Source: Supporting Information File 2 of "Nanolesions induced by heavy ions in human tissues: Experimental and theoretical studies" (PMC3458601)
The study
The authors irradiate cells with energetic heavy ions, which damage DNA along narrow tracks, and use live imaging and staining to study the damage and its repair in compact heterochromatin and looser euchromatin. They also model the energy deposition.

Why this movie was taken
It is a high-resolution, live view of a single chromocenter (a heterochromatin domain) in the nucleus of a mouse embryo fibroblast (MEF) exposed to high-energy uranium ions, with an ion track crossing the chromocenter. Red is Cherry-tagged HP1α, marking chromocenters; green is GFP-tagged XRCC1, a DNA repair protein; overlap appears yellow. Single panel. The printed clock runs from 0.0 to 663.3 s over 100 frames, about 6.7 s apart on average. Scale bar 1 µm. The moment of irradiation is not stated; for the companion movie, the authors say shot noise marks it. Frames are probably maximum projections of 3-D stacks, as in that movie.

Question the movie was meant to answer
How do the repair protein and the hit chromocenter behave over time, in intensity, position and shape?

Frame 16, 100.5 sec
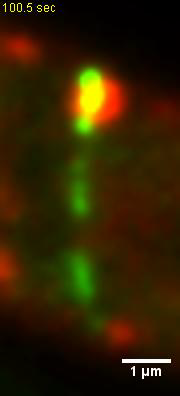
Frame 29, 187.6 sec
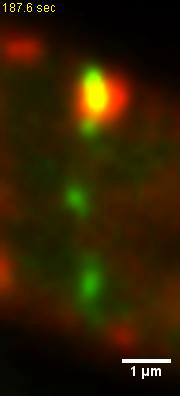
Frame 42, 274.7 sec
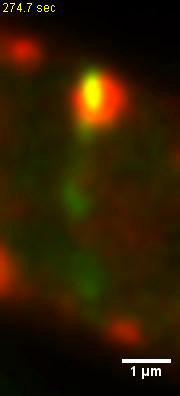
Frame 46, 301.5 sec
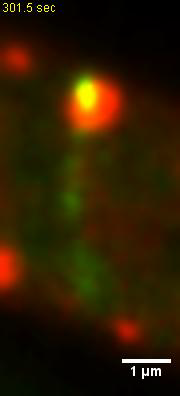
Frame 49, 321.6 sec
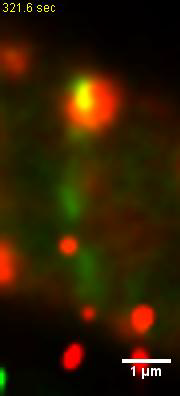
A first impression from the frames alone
The first track bows coherently to one side within about two minutes and stays bowed. Seen: at 33-54 s the core, mid-nucleus beads and far-border segment lie nearly on a straight line, as an ion track should. By about 94-190 s the mid-nucleus site sits roughly 0.3 µm to one side of the line joining the other two (rough reading from contact sheets), and a similar offset remains at 274.7 and 321.6 s. The notes call this local drift and mention bending mainly at 482.4 s, but it starts earlier and looks like one early displacement that is then held, not random jitter that grows with time. Inference: a micrometre-scale chromatin region may have shifted as a unit after damage, for example by local expansion or release of tension. Different beads gaining and losing XRCC1 could mimic part of it, but not easily a sideways offset.

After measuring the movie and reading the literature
A straight ion track kinks sideways within a minute
In one mouse cell, about a minute after a uranium ion crossed the nucleus, the middle of the line of repair protein moved about a fifth of a micrometre sideways within roughly 13 seconds and the line stayed bent for minutes, for a reason this movie cannot settle.

A fast uranium ion damages DNA along a straight line, so a later bend in the repair-protein line can record chromatin movement. Three tests the mechanical claim needs could not be run: an unirradiated or PARP-inhibited comparison, a dense chromatin label beside the track, and 3-D data. The cause is therefore untested, and the count is one track of three.

The bend itself is real. I measured how far the mid-nucleus XRCC1 site lies from the line joining the chromocenter core and the far-border segment; drift, rotation and shear cancel. The offset is +0.02 µm (s.d. 0.04) in frames 3-9, then changes by 0.20 µm between 53.6 and 67.0 s. Other single steps up to frame 50 are about 0.10 µm or less. The peak itself moves, and about a micrometre of track moves with it. The offset keeps its side up to frame 71, but falls back to about 0.14 µm at frame 35, and the far tip goes the opposite way, making an S rather than a simple bow.

Is it more than ordinary wandering? The evidence is split. Published tracking of ion-induced foci gives 0.7 µm² in the first hour (PMC3961414); extrapolated, 14.5% of simulated tracks shift as much, or 3.8% under normal diffusion. But that null overstates motion over seconds here. Calibrated on this movie's own fluctuations, the mean shift has a probability of 0.5% or less, and the two-frame step 3-14%. HP1α texture left of the track does not share the shift beyond noise (-2.0 and -0.6 px against -10.8 px for the bead); I had first read it as shared and withdraw that. The right side could not be followed. Against a damage response, neither companion track clearly repeats it; one changes by 1.8 px, within the 1.2-2.2 px of undamaged chromocenter triplets. And this track was singled out because it looked bent.

The source paper reports bent streaks in fixed cells at 30 minutes or more and, for this movie, billowing and drift of the chromocenter's damaged domain. Its Figures 2, 3 and 9 do not show this event. Its reference 8 could not be read. What is left as new is one early, step-like shift of a euchromatic stretch. I put constrained motion with a rare jump or deformation at about one half, and a damage-driven mechanical release at about a quarter.

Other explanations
1. Damage-driven local expansion or tension release (about 0.27). For: one step about 45 s after the first XRCC1 signal, then quieter; left neighbours do not share it; mean shift improbable under the movie's own later motion. Against: 1 of 3 tracks; S shape not predicted; partial return at frame 35; PARP inhibition did not change focus mobility in PMC3961414 (other cells, protein and time scale). 2. XRCC1 shifting between neighbouring sites within a broad lesion (about 0.1): brightness of beads changes meanwhile; against, one peak moves and two beads shift together. 3. Projection or out-of-plane motion (about 0.08): a maximum projection may change which plane dominates; a pure tilt would not bend a line; cannot be tested. 4. Whole-nucleus drift, rotation or shear as main cause (about 0.02): cancelled by the three-point bow. 5. Movement of the reference ends (about 0.03): core stayed at x 94-95 and the low segment moved -4 px while the bead moved about -12 px over frames 9-11.

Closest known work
Nearest: PMC3961414 (opened). Same: live tracking of charged-particle tracks, submicron confined or subdiffusive motion of comparable size, no PARP or LET effect found. Differs: human 53BP1 foci, averaged over foci and an hour; no bow or first-minute step in the passages read. PMC3458601 (source, opened): straight streaks bend, but at chromocenters and in fixed cells at 30 min or more. PMC3753591 (opened, passages): MDC1 foci subdiffuse; stresses correcting nuclear movement and deformation. PMC6989695 (opened, passages): live heavy-ion tracks, transient XRCC1; no bowing found. PMC11202905 (abstract opening only): subdiffusion with rare directed or long-range motion of breaks. PMC5987180 (abstract opening only): neighbouring chromatin domains move together. Reference 8 of the source (Jakob et al. 2011) was not found by search and I could not read it, so a description there is possible. Left as new: only one example of an early, step-like sideways shift of a euchromatic track stretch.

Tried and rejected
Registration on one chromocenter (it moves and the nucleus deforms), replaced by the three-point bow. 'Neighbours share a third of the shift', from checks: withdrawn, because the same windows move 2-5 px in control intervals before the step and a repeat with a positive control gave -2.0 and -0.6 px. Green-texture matching and all matching right of the track: low correlation or hits at the search limit. Far-tip ridge after frame 34: background. Seed tracking in the companion movie: some seeds drift, repeated with fixed bands. Published-motion null as a test of the step: it overpredicts short-time motion.

